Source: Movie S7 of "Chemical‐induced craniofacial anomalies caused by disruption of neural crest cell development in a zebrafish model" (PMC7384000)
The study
The authors expose zebrafish embryos to 12 chemicals known to be teratogens in mammals and examine the head skeleton, neural crest gene expression, eyes, otic vesicles and heart.

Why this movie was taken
It is one of a set of heart movies, one per chemical plus untreated and DMSO controls, used to look at heart form and beating at 72 hours post fertilization (hpf). This embryo is wild type (RIKEN WT), dechorionated and kept in caffeine (500 µM in E3 medium, replaced daily) from 4 hpf. The set was filmed in bright field under a stereomicroscope with embryos embedded in 3% methylcellulose. There is no fluorescent marker or stain. Single panel, one embryo, head to the left; no labels, clock or scale bar. The heart has two chambers, an atrium and a ventricle; the frames do not mark them. Frame interval and total duration are not stated; the authors counted beats in a 10-second window. Many frames in the file are repeats.

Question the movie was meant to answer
What do the heart's shape, size and beating look like in an embryo raised in caffeine?

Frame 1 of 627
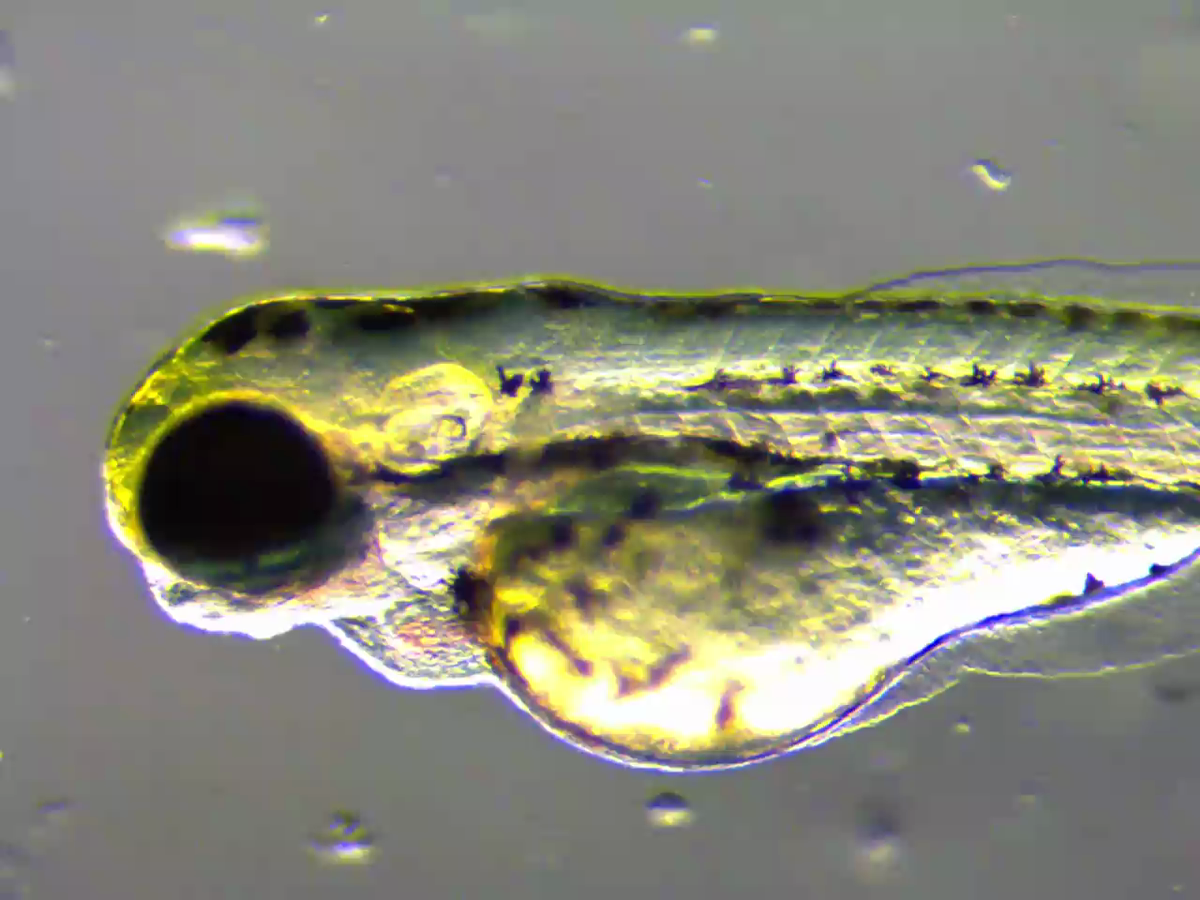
The heart of this three-day embryo lies in the pericardial cavity, under the hindbrain and pharynx and against the front of the yolk. In zebrafish of this age, pacemaker cells at the venous inflow start each beat. Blood returning over the yolk fills the thin-walled atrium, which empties into the thicker ventricle, and the ventricle drives it through the outflow tract to the gill arches. Each contraction needs a rise in cell calcium. In fish, how much of it comes from the sarcoplasmic reticulum rather than through the cell membrane is debated [PMC3163583].

Caffeine could disturb this in several ways: it blocks adenosine receptors, inhibits phosphodiesterases so cAMP rises, and at high doses opens ryanodine receptors. Exposure since 4 hpf spans heart specification, tube formation and looping, so the movie probes both construction and pumping.

Here the embryo has a pigmented eye, an otic vesicle, segmented trunk muscle and a large yolk. The heart region holds a reddish patch, probably haemoglobin in blood within a chamber, so red cells seem to be present. The pericardial wall bulges below the throat, with a narrow space between it and the front of the heart. That bulge is deeper than in the untreated and DMSO movies but about a third as deep as in the retinoic-acid movie, so any oedema is probably mild. Chamber borders are indistinct, and a single frame cannot show beating, rate or rhythm.

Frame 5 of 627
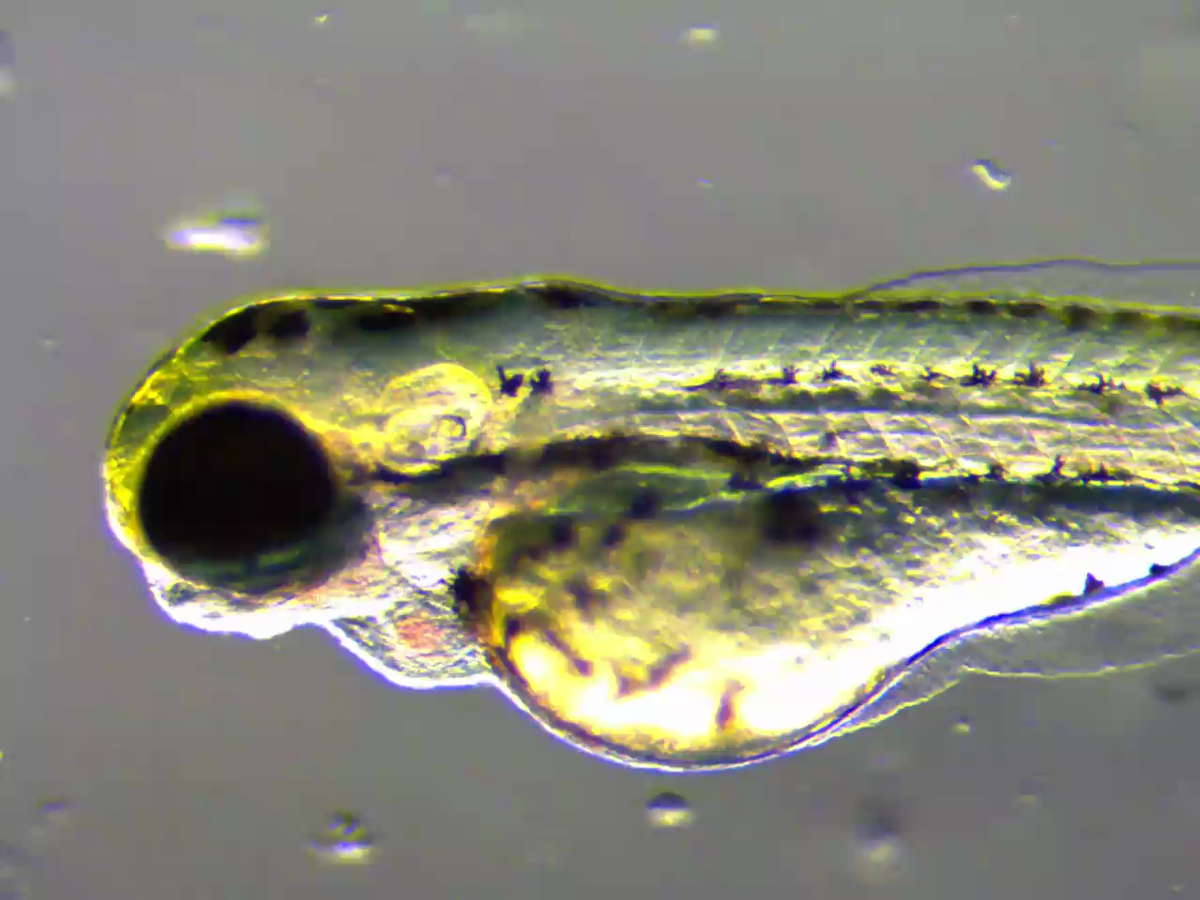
The heart is beating, and this interval catches blood gathering in one place. In the first frame haemoglobin was spread thinly, trailing back toward the yolk. It then deepens and draws into a compact, rounded pool in the middle of the heart region, while the tissue between the pool and the pharynx and yolk front changes texture. The eye, otic vesicle, trunk and outer pericardial wall stay still, so the heart itself is moving. This supports the earlier reading that the reddish patch is blood inside a chamber.

The pool could be the atrium, full of blood from the yolk veins and starting to squeeze it forward from the venous end, which fits the loss of the trailing blood behind it. It could instead be the ventricle filling as an unseen atrium contracts. The first reading is at least as likely, because in the untreated and DMSO movies the blood that collects nearest the yolk is the first of two pools, and a second, more ventral one fills after it. Either way, the embryo's cardiomyocytes still contract and blood still moves after almost three days in caffeine. Only about a tenth of a beat is visible, so rate and rhythm remain open.

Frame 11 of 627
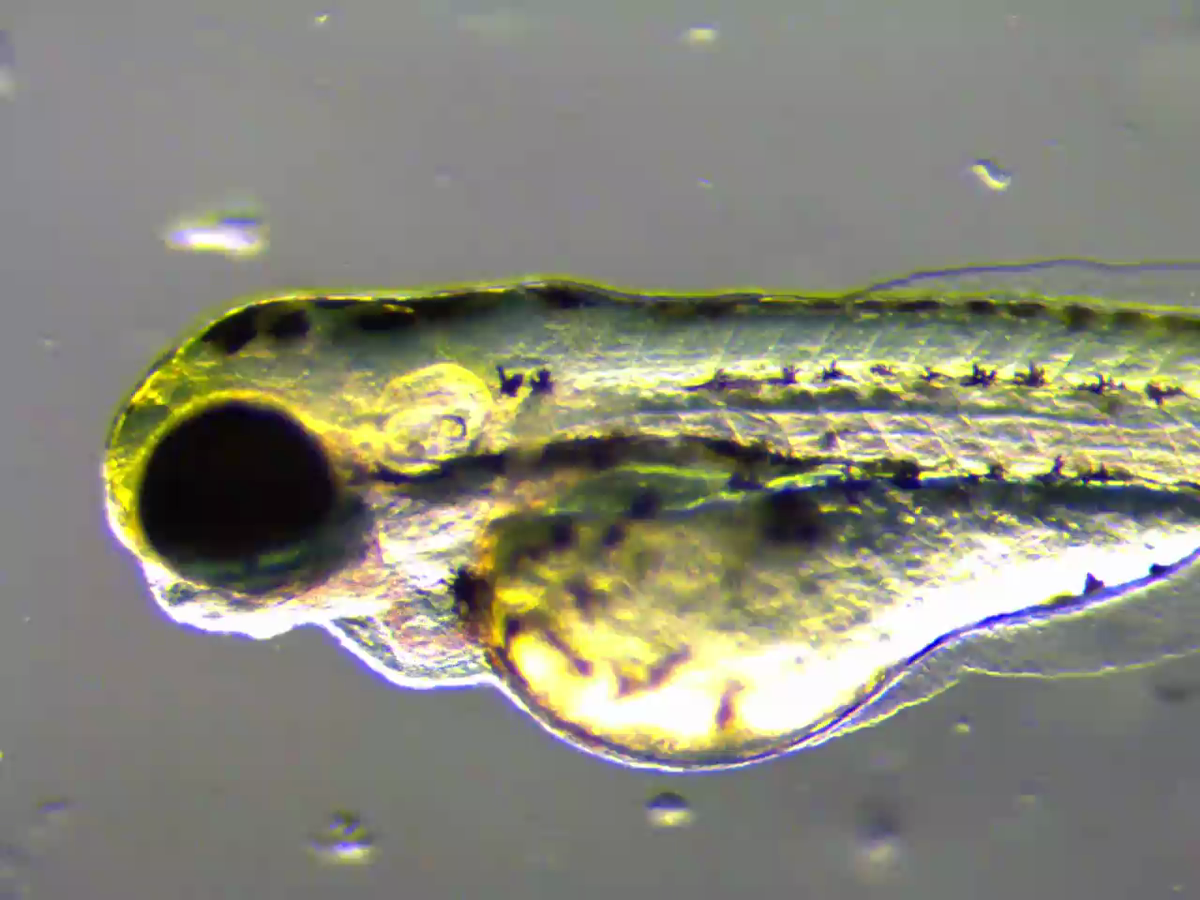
The heart now empties the place where blood had pooled, and blood starts to return behind it. The pool tightens and shifts toward the head, forming a dense patch below the pharynx. It then breaks up, leaving haemoglobin faintly at the front of the heart and in a thin streak reaching back to the yolk front. Two readings fit. Blood may pass from the atrium into a ventricle ahead of it while the yolk veins begin to refill the atrium, or a ventricle may eject toward the outflow tract as the atrium fills. The streak could include some backflow, which these frames cannot resolve.

A pale, curved edge now stands out around the front of the heart, and a smooth band appears beneath it as the pool leaves. Both are set back from the still pericardial wall. They are probably chamber wall, the band drawn inward as the pooled blood is squeezed out, but which chamber it belongs to is not shown.

Only about half a beat has passed since the first frame: blood has gone from a filling pool to the emptied state, and has not yet gathered again. Caffeine has not abolished coordinated movement of blood, but half a beat gives neither rate nor regularity.

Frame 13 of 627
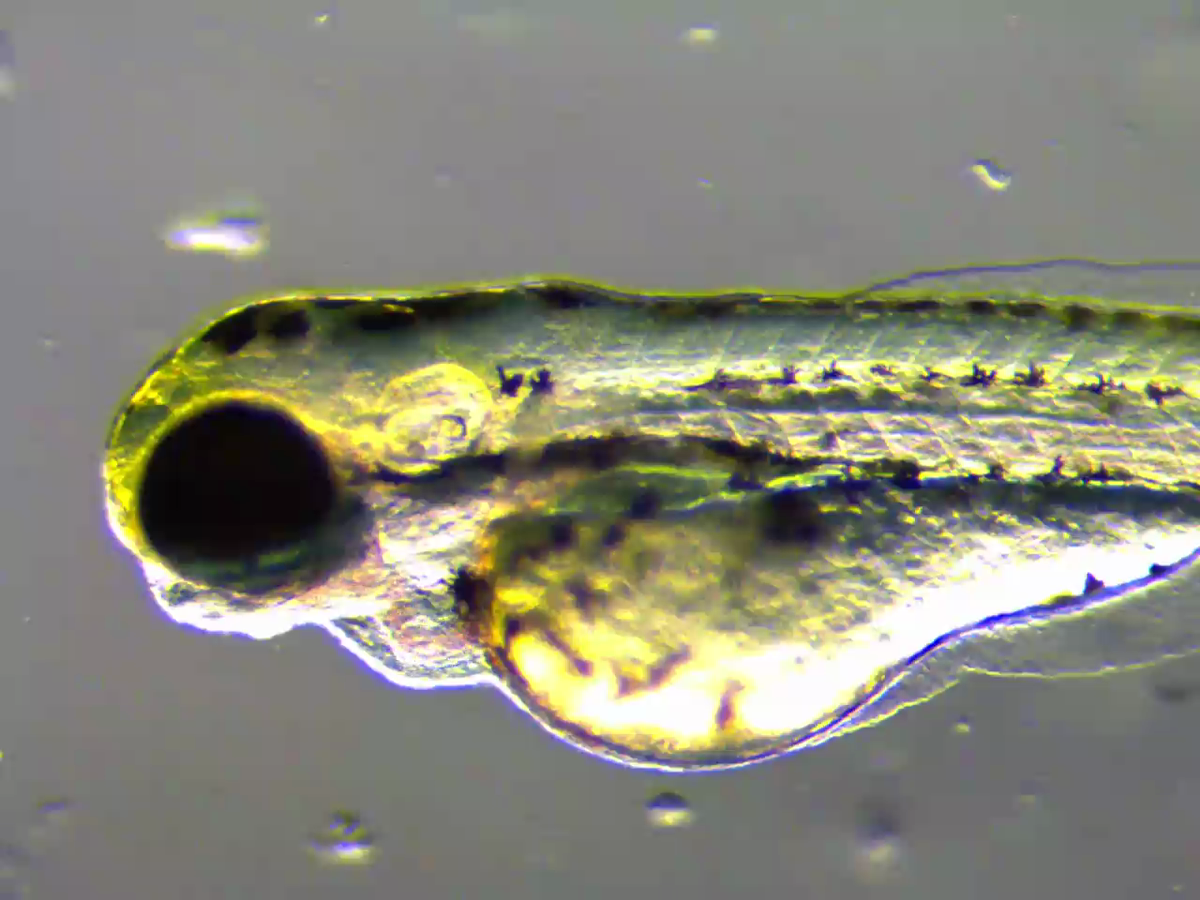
The heart shows no visible change over this interval. Blood stays in the same emptied pattern, faint at the front of the heart below the pharynx and in a thin streak back to the yolk front, and the pale edge of chamber wall holds its position. This stillness is the same instant shown again: the untreated and DMSO movies also freeze from this point in the file. It is therefore not evidence that a chamber is held in contraction or that the heart has paused, as a conduction block or missed beat might cause.

The interval adds nothing about how caffeine affects rate, rhythm or relaxation. The next real test is whether blood pools again in the middle of the heart, which would show that the chamber holding it relaxes and refills.

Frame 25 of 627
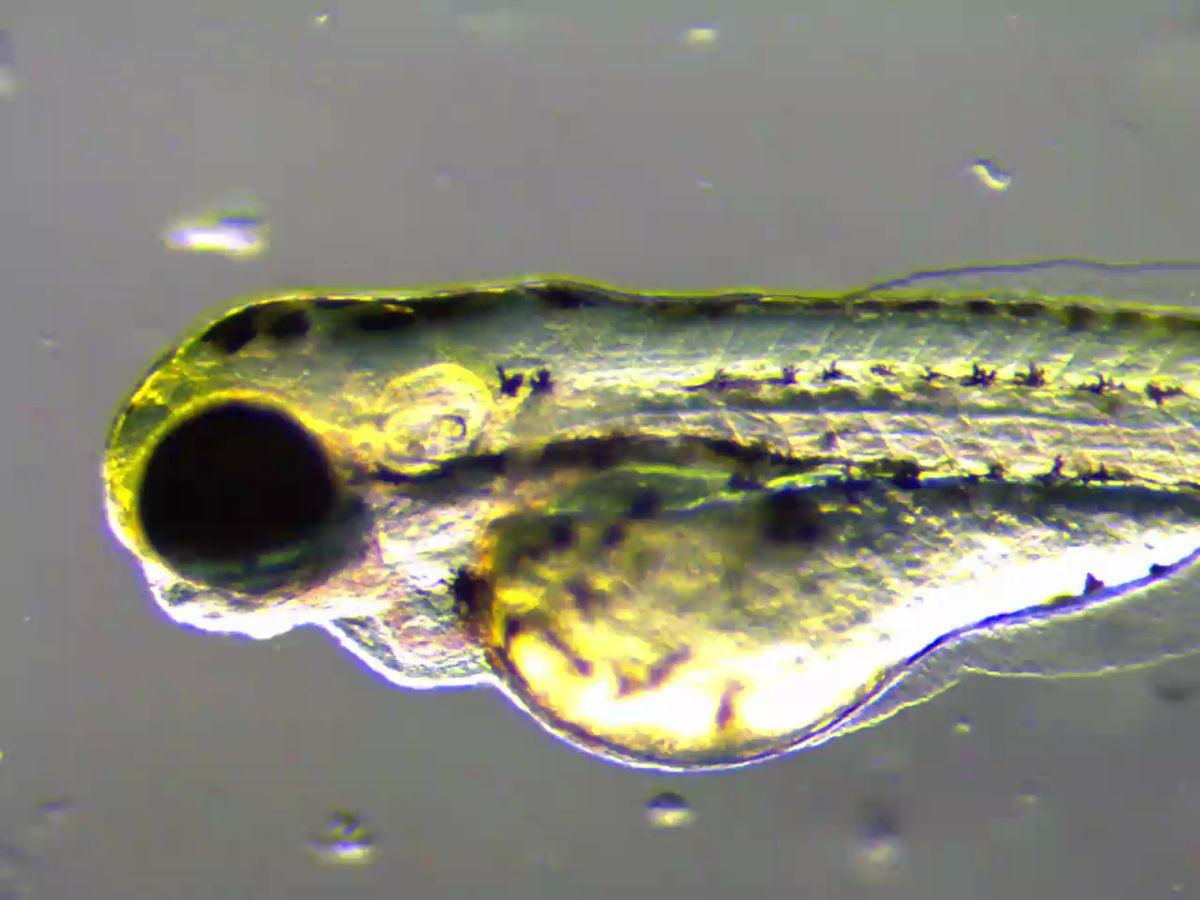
The heart again shows no visible change: blood keeps the emptied pattern, faint below the pharynx with a thin streak back to the yolk front, and the presumed chamber wall stays where it was. The chamber has not refilled, so relaxation after this beat is still unseen.

The file has now held this one instant for about fourteen frames, longer than the half-beat shown before it. If it were real it would be a pause, and a pacemaker pause or conduction block would normally leave the heart relaxed and filling, with blood creeping in from the veins. Here not even the streak of blood shifts. The untreated and DMSO movies stand still over the very same frames, so the pause belongs to the recording and not to caffeine. Nothing here shows an arrhythmia, a contracture from calcium overload or an effect on rate.

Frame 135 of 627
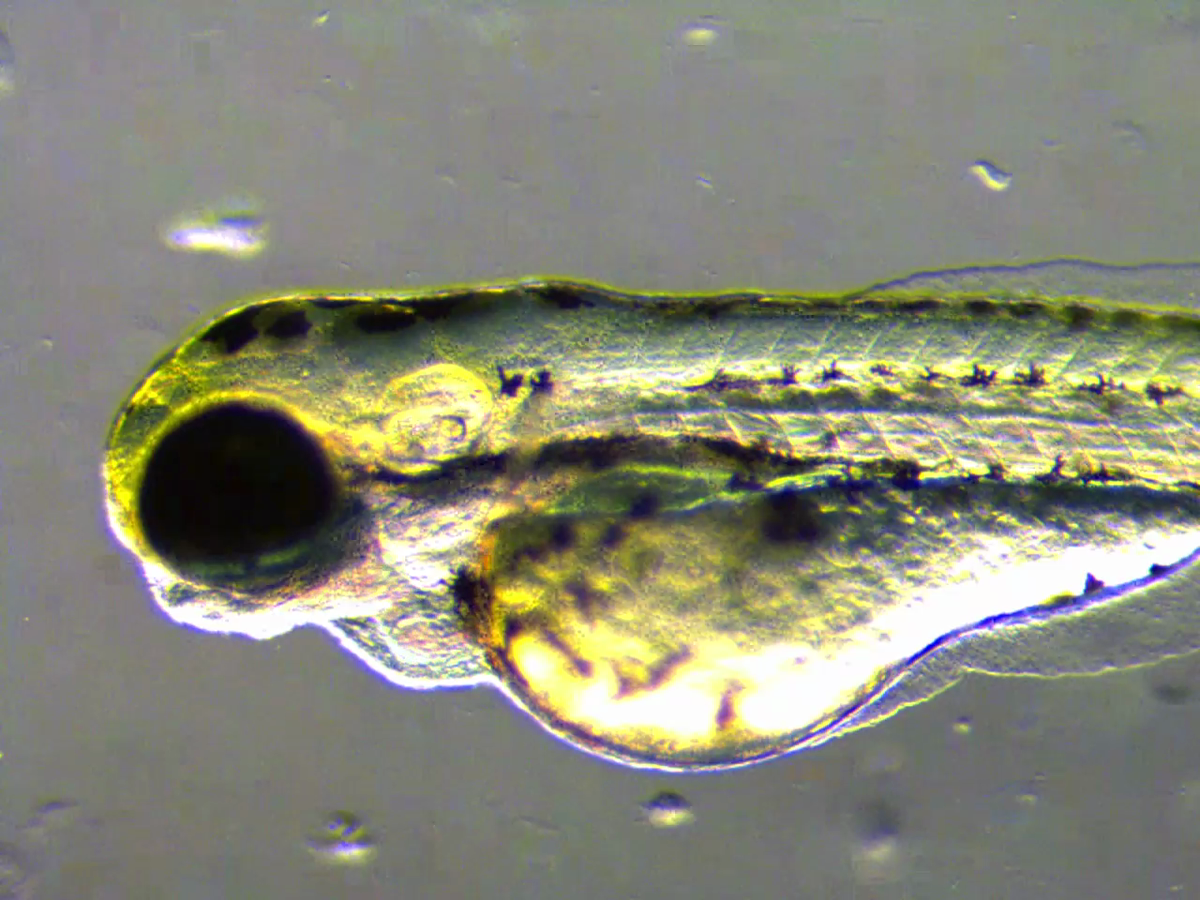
The heart has beaten about five more times, and each time the chamber relaxes and refills, so there was no arrest. In the latest beat, blood lies thinly in the lower heart, deepens into a compact central pool, moves forward toward the pharynx and fades there, while a fainter pool reforms on the yolk side in the current frame. The earlier sequence is thus completed and repeated, so pacemaker firing, conduction and calcium cycling evidently remain coordinated enough to move blood in caffeine.

A second still stretch lies just before this beat, with blood held at the front of the heart. When movement resumes, the heart has jumped ahead to refilling, and the next forward push comes on schedule, about 22 frames after the last. The heart therefore kept beating while the picture stood still, which excludes a dropped beat there. Once past the first still stretch and a few frames of settling, beats recur every 20 to 24 frames.

Curved lines surround the faint pool, probably the wall of the chamber partway through refilling. The two chambers cannot be outlined, so looping and chamber size remain uncertain. The pericardial contour has not changed, giving no sign of worsening oedema. Without the frame interval the beats cannot be put into seconds.

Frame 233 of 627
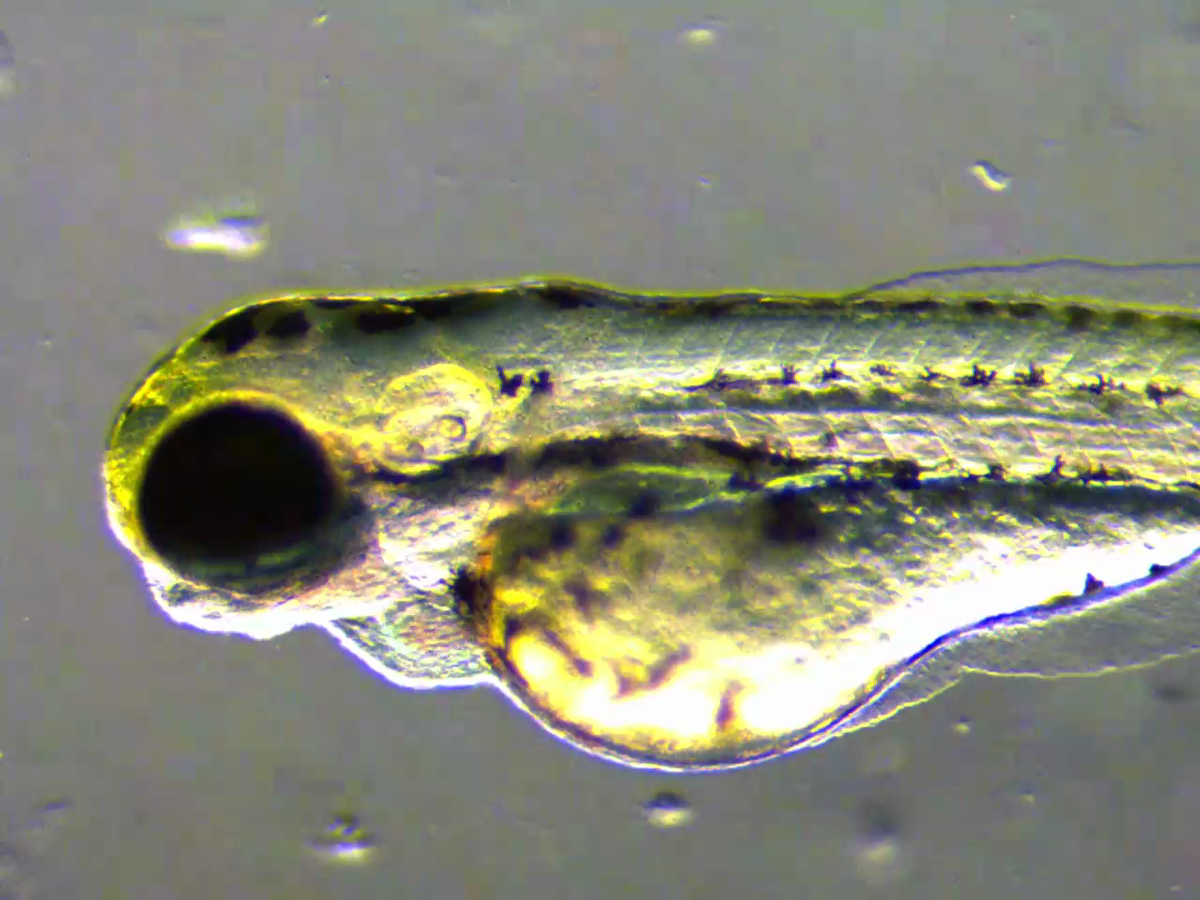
The heart is still moving blood from the yolk side toward the pharynx, about four beats later and with the same order of events. Haemoglobin collects low in the heart, condenses into a pool, stretches obliquely toward the head and becomes a smaller patch just below the pharynx. As that patch fades, blood reappears near the yolk front and gathers again, which fits renewed venous inflow better than backflow, though some leakage across immature valve cushions cannot be excluded.

The front patch lasts nearly half the beat and fills as the yolk side empties, so it is probably blood in a second compartment. In the untreated and DMSO movies two pools alternate in the same way, atrium and then ventricle. By that comparison the yolk-side pool here is more likely atrium, and the front patch ventricle. Ventricle emptying into the outflow tract is still possible, because the walls are indistinct.

The path also differs. In both control hearts blood first runs down and forward into a ventral ventricle and then turns up toward the pharynx. Here it runs straight forward and up. Chambers lying more in line, from reduced looping, would explain this, but a different tilt of the embryo could contribute.

The pericardial contour is unchanged, so oedema is not visibly building.

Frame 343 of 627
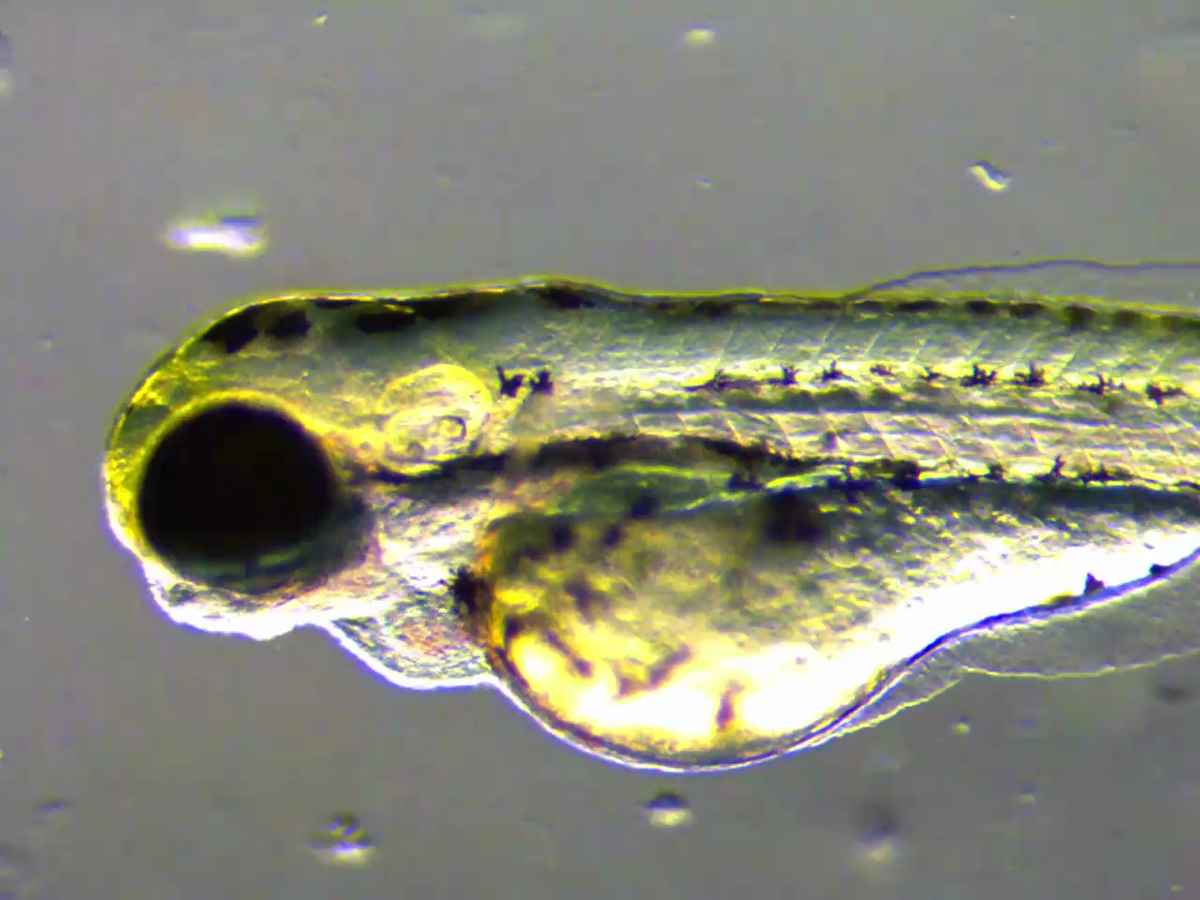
The heart has completed about five more beats and returns to a nearly identical filling state: the diffuse central pool in the current frame matches the one that opened this beat. Blood concentrates into a dense central pool, shifts obliquely up toward the pharynx, thins there, then reappears as a streak from the yolk front and gathers again. Such a repeat needs relaxation as well as contraction, so cardiomyocytes are probably clearing calcium from the cytoplasm well enough to refill despite the caffeine.

The front patch lasts about as long as in earlier beats, and blood returns at the yolk side as it fades. This fits a ventricle at the front ejecting while the atrium refills behind it. A central ventricle ejecting into the outflow tract is less likely but not excluded, so looping stays unresolved.

The forward push has recurred every 20 to 24 frames since the last note, with no skipped or early beat. The pericardial contour is unchanged and no clear fluid space has opened, so these beats show no progressive oedema, pump failure or arrhythmia.

